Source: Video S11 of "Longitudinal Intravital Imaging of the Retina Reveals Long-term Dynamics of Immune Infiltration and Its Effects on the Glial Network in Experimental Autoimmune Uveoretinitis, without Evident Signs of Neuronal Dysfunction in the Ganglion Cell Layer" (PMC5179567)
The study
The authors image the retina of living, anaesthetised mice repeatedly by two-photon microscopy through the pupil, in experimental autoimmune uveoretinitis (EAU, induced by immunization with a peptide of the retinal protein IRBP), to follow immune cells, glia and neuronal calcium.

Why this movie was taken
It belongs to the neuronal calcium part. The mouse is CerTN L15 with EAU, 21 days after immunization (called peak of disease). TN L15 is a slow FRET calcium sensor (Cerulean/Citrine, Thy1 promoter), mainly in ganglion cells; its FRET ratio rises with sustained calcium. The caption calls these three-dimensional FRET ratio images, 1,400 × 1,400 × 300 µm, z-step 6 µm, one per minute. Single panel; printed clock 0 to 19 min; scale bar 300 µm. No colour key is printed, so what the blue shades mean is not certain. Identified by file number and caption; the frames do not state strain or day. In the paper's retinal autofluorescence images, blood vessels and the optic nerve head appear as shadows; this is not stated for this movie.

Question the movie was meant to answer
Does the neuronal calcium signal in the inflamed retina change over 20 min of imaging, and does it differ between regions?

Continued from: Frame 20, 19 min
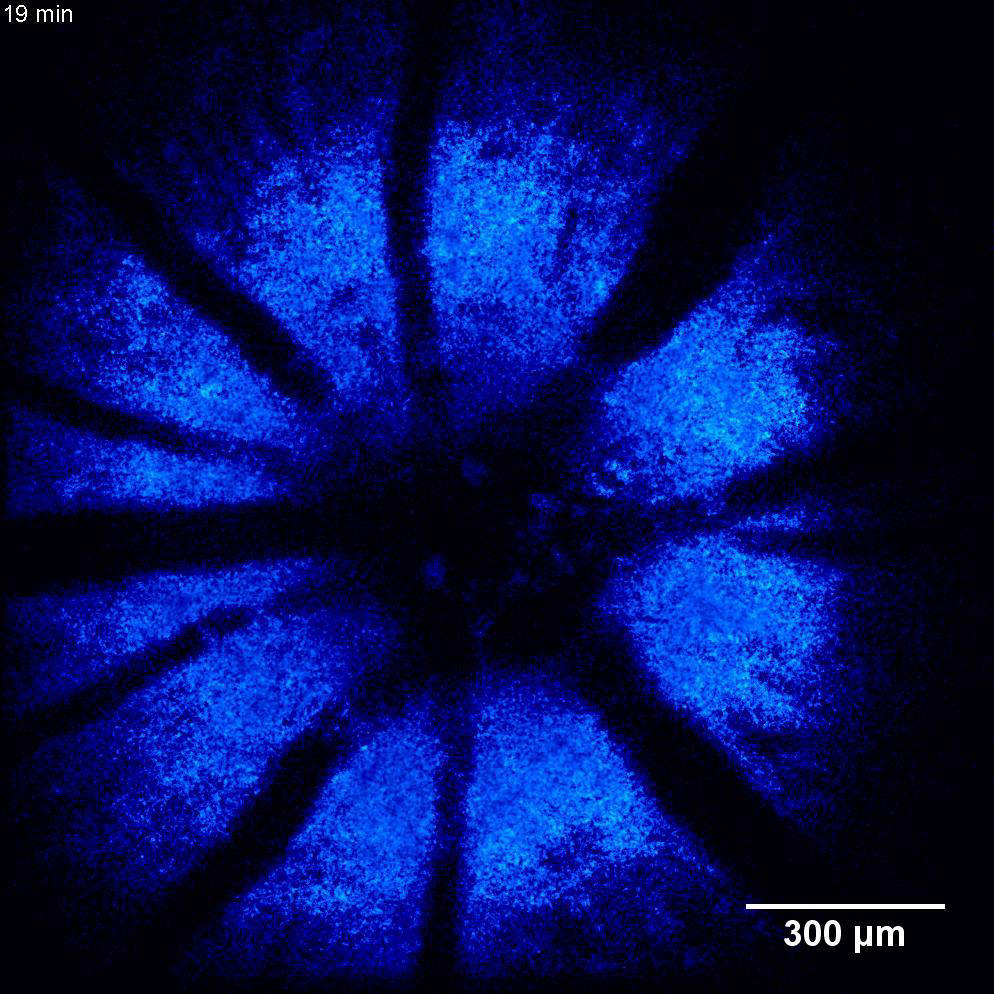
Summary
Ganglion cells send their axons across the inner retina to the optic nerve head. Their pumps and exchangers normally keep cytosolic calcium low, so a lasting rise in the TN L15 ratio would suggest failing calcium control or persistent activity. In EAU, leukocytes recruited by T cells primed against IRBP might disturb that control. Here the signal fills wedges between probable vessel shadows around the dark disc, and two wedges on one side stay strongest throughout. The pattern is not static. From about 3 to 15 min all wedges brighten near the disc, most clearly above it and on the side opposite the strongest wedges, then level off; most outer parts weaken, especially after 15 min. Above the disc the inner limit of the signal advances about 90-135 µm, while vessel shadows there move only about 20-35 µm. Sideways movement alone cannot explain this, but a slow change in focus, illumination or eye position can. Dark gaps in the inner wedges are present from the start to the end. Small bodies within the disc persist and fluctuate in brightness; most barely move.

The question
The movie answers partly. Over time, the displayed signal does change: it builds slowly near the disc and falls in the periphery. A healthy CerTN L15 retina imaged the same way also gains signal in some regions and loses it in others, with even larger tissue drift, so this change cannot be credited to inflammation or safely to calcium. No wave, flash or abrupt regional rise is seen. Between regions, the displayed signal differs in every frame, strongest in the wedges on one side of the disc and weak peripherally. Whether this is a calcium difference is unresolved: no colour key is printed, and the display may be weighted by intensity. In a later recording of what its vessel pattern suggests is the same eye, the opposite side is strongest and the side that is brightest here is nearly dark, so the regional pattern is not a fixed property of the retina; alignment or disease could have changed it. Single-cell events and brief spikes would be missed.

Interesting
1. A faint body in the upper part of the disc lies about 50 µm from its starting place at 19 min, while the lone body below it moves about 10-15 µm. Bodies and vessel shadows between them shift by intermediate amounts, up to about 35 µm, so most of this is probably tissue shear. The body is also barely visible from 5 to 12 min, so it may not be one cell throughout. A slowly crawling leukocyte is possible, with low confidence. Labelled leukocytes or microglia, tracked faster with a vessel dye, would test it.

2. The slow inward shift of signal is shared by all wedges. It could be a change in sampled depth or illumination, deformation of swollen tissue, or a calcium rise around the disc. I am sure of the shift, not of its cause. Registered volumes with separate Cerulean and Citrine channels would test it: a calcium rise moves the two channels in opposite directions, a focus change moves them together.

3. A dark patch about 40 µm wide persists in the outer part of a wedge below the disc throughout the movie. It could be a fold, infiltrate, small vessel or area of ganglion cell loss. The patch is fairly certain, its identity a guess. OCT and later RBPMS staining of the same place would distinguish most of these.

